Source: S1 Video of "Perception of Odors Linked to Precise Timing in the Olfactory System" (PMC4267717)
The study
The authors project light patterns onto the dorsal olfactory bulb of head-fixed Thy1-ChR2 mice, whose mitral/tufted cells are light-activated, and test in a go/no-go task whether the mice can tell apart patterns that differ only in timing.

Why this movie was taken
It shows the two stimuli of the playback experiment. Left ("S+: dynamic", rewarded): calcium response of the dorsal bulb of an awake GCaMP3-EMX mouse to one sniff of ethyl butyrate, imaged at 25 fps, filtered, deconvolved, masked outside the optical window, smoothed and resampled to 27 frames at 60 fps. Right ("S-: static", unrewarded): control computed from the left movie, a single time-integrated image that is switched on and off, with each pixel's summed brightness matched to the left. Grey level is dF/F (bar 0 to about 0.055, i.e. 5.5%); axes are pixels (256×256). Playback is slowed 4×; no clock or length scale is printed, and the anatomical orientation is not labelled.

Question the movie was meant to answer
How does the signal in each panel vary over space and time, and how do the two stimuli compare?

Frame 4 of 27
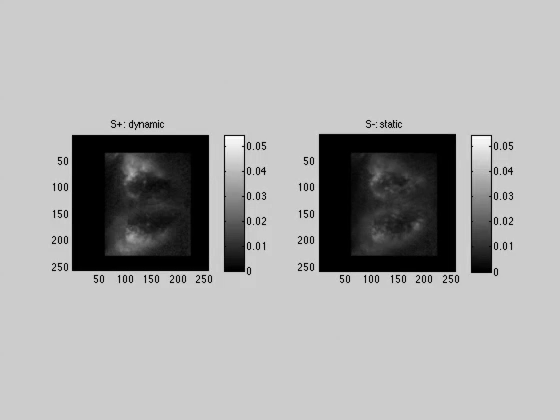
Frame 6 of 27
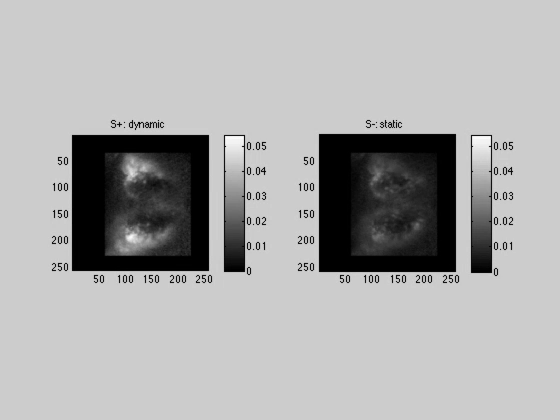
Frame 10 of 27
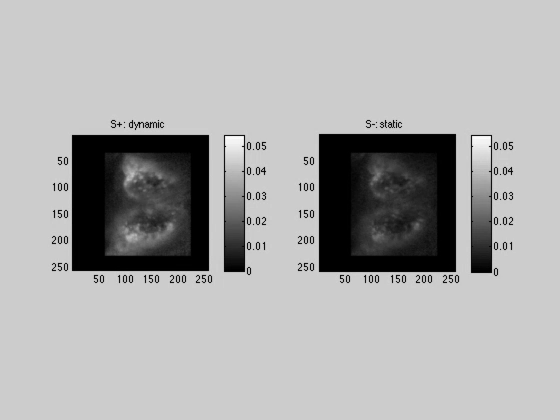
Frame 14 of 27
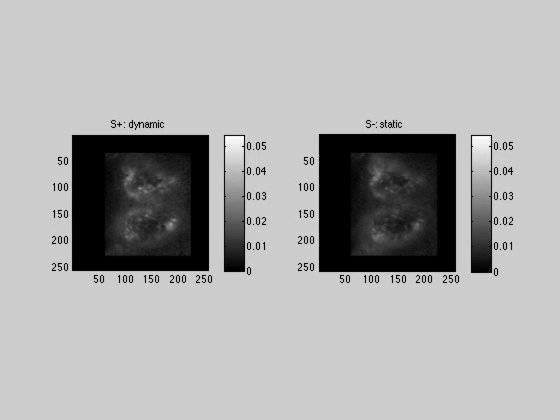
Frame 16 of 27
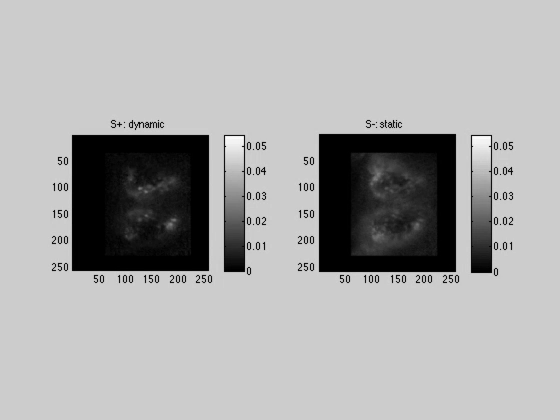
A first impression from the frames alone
Activity seems to work its way around the rim rather than simply switching from an early to a late group. In one bulb the signal leads at the near-end outer flank (frames 4-7). The curved near-end rim becomes most prominent next (about frames 9-13), and the inward-facing chain outlasts it (about frames 15-18). In the other bulb the lead is also near-end and outer, but the late peak is at the far end. Intermediate sites therefore have intermediate timing, which suggests a graded latency map laid out along the ring. Known biology allows this through graded odorant arrival, graded receptor affinity or spreading inhibition. A real travelling process is possible but not shown, because 25 fps imaging resampled to 60 fps can turn independent delays into apparent motion.

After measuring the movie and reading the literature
Smell response: rear-outer bulb peaks first, inner-front last
After one sniff, the rear-outer part of both mouse olfactory bulbs peaks roughly 80 ms before the inner and front parts, but activity does not visibly travel round the rear rim, because rim sites start rising at about the same time as the rear-outer ones.

This is one sniff in one mouse, seen in two bulbs through heavy processing. Repeats, raw traces and a movement control could not be tested.

The first reader saw activity lead at the near-end outer flank of each bulb, pass along a curved near-end rim and end in an inward chain or far-end cluster, and read a latency map along the ring. The paper's figure fixes the orientation: near end is posterior, outer is lateral.

The broad order is there. Of 12 bright posterior-lateral spots, 12 peak at frames 6-9; of 19 inner and far-end spots, 19 peak at frames 11-13, roughly 80 ms later. The timing maps of the bulbs mirror each other (r = 0.94). Two limits apply. Only 12 of 19 inner and far spots keep a late peak once local background is removed, and only 8 of 19 stay bright to about frame 21. Brighter spots also tend to be earlier (rho -0.59), so amplitude may contribute.

Travel round the near-end rim is not supported. The arc rises about when the flank does: 7 of 14 arc spots start later than the posterior-lateral median and 7 do not. Along the unwrapped rim the peak jumps from frame 6-7 to 11 while half-rise stays flat. On rim averages a two-way cosine beats one-way travel in both bulbs, but spot fits are split: the lower bulb slightly favours one-way. On the lateral flank toward the anterior end peak time does shift smoothly, so some gradation stands.

Some arc sites rise early, dip near frame 7 and peak again near 12. This holds in 4 of 14 arc spots. The lobes are spaced at 7.5-8.6 Hz, next to the 7.5 Hz filter cutoff, and 9 of 269 simulated settings make such lobes. I do not count it as biology.

The difference is also not proven to be a two-group switch: three waveforms fit better than two, and resampling by itself bunches peak times.

The paper plots the posterior-anterior delay at two sites and cites caudo-lateral before antero-medial. A later paper reports fast posterior-lateral and slow anterior-medial dorsal responses. The solid part is therefore known. Its cause is untested: labelled cells are periglomerular and granule-layer cells, so airflow, receptor affinity and inhibition cannot be separated.

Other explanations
1. Travelling process round the rim. For: order of prominence; smooth peak shift on the lateral flank; one-way model slightly better for lower-bulb spots. Against: no consistent arc lag (7 of 14 later); abrupt peak jump; two-way cosine better on averaged rim COM in both bulbs; shift-and-stretch of the early waveform fits most arc sites badly (error 0.22-0.32, but 0.12 at L_near). About 0.05.

2. Graded latency map ordered along the ring (first reader). For: COM changes smoothly with angle; lateral flank graded. Against: onset flat through the arc; late sites in the lower bulb fall in two clusters with earlier ones between. About 0.12.

3. Two discrete latency classes. For: spot half-rise, peak and half-fall favour two or three groups by BIC (rise 194.6 to 156.0). Against: COM barely does (160.5 v 158.3); a third waveform helps; uniform latencies resampled from 25 to 60 fps already bunch peaks. About 0.1.

4. Processing, shared fluctuation, or movement/blood signal. For: arc lobes are 7-8 frames apart (7.5-8.6 Hz), next to the 7.5 Hz cutoff; waveform spreads between and outside the bulbs; in a wider simulation 9 of 269 settings gave a two-lobe dip >8% of peak, the four largest (37-69%) with 250 ms pulses and one window start, so the pipeline can make lobes. Against: most settings do not; I did not inspect those nine waveforms. As cause of the lobes about 0.6; as cause of the early/late regional difference about 0.03.

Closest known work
Nearest: PMC6768483 (opened). Same: dorsal bulb posterior-lateral fast, anterior-medial slow for methyl valerate (6 mice), slower anterior-medial in 5 of 6 odours, timing not predicted by amplitude dorsally. Differs: receptor-neuron signal, other odours, many mice, T90 maps rather than rim timing. Left as new: only the caudal-arc two-lobe detail, in 4 of 14 spots.
PMC4267717 (source, opened): same movie; two-site posterior/anterior delay plotted.
PMC6674558, Spors et al. 2006 (not open): known here only through citation.
PMC6597857 (opened at passages): latency differs by glomerulus and odour, receptor responses mostly simple transients; no regional map in those passages.
PMC3610170 (opened at passages): awake output-cell imaging, sniff-driven dynamics; no rim order in those passages.
PMC6397951 (abstract only): glomerulus-specific onset latencies in juxtaglomerular cells.

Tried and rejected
One-way travel: worse on averaged rim COM in both bulbs and on upper-bulb spots, slightly better on lower-bulb spots. Planar gradient over spots: COM R2 0.66 upper, 0.37 lower, below the angular fit. Peak-time bimodality as proof of two classes: resampling alone bunches peaks. A two-lobed arc as a general property: withdrawn, only 4 of 14 spots. My first statement that most late sites half-fall near frame 21: withdrawn, 8 of 19. First simulation gave only small secondary lobes; the wider one gave clear lobes in 9 of 269 settings, so a pipeline origin is not excluded. Display drift: static panel constant to 0.006 grey levels over frames 6-22; its apparent brightness change in the contact sheet is not in the pixels. Amplitude confound: found (rho -0.59) and not removed.

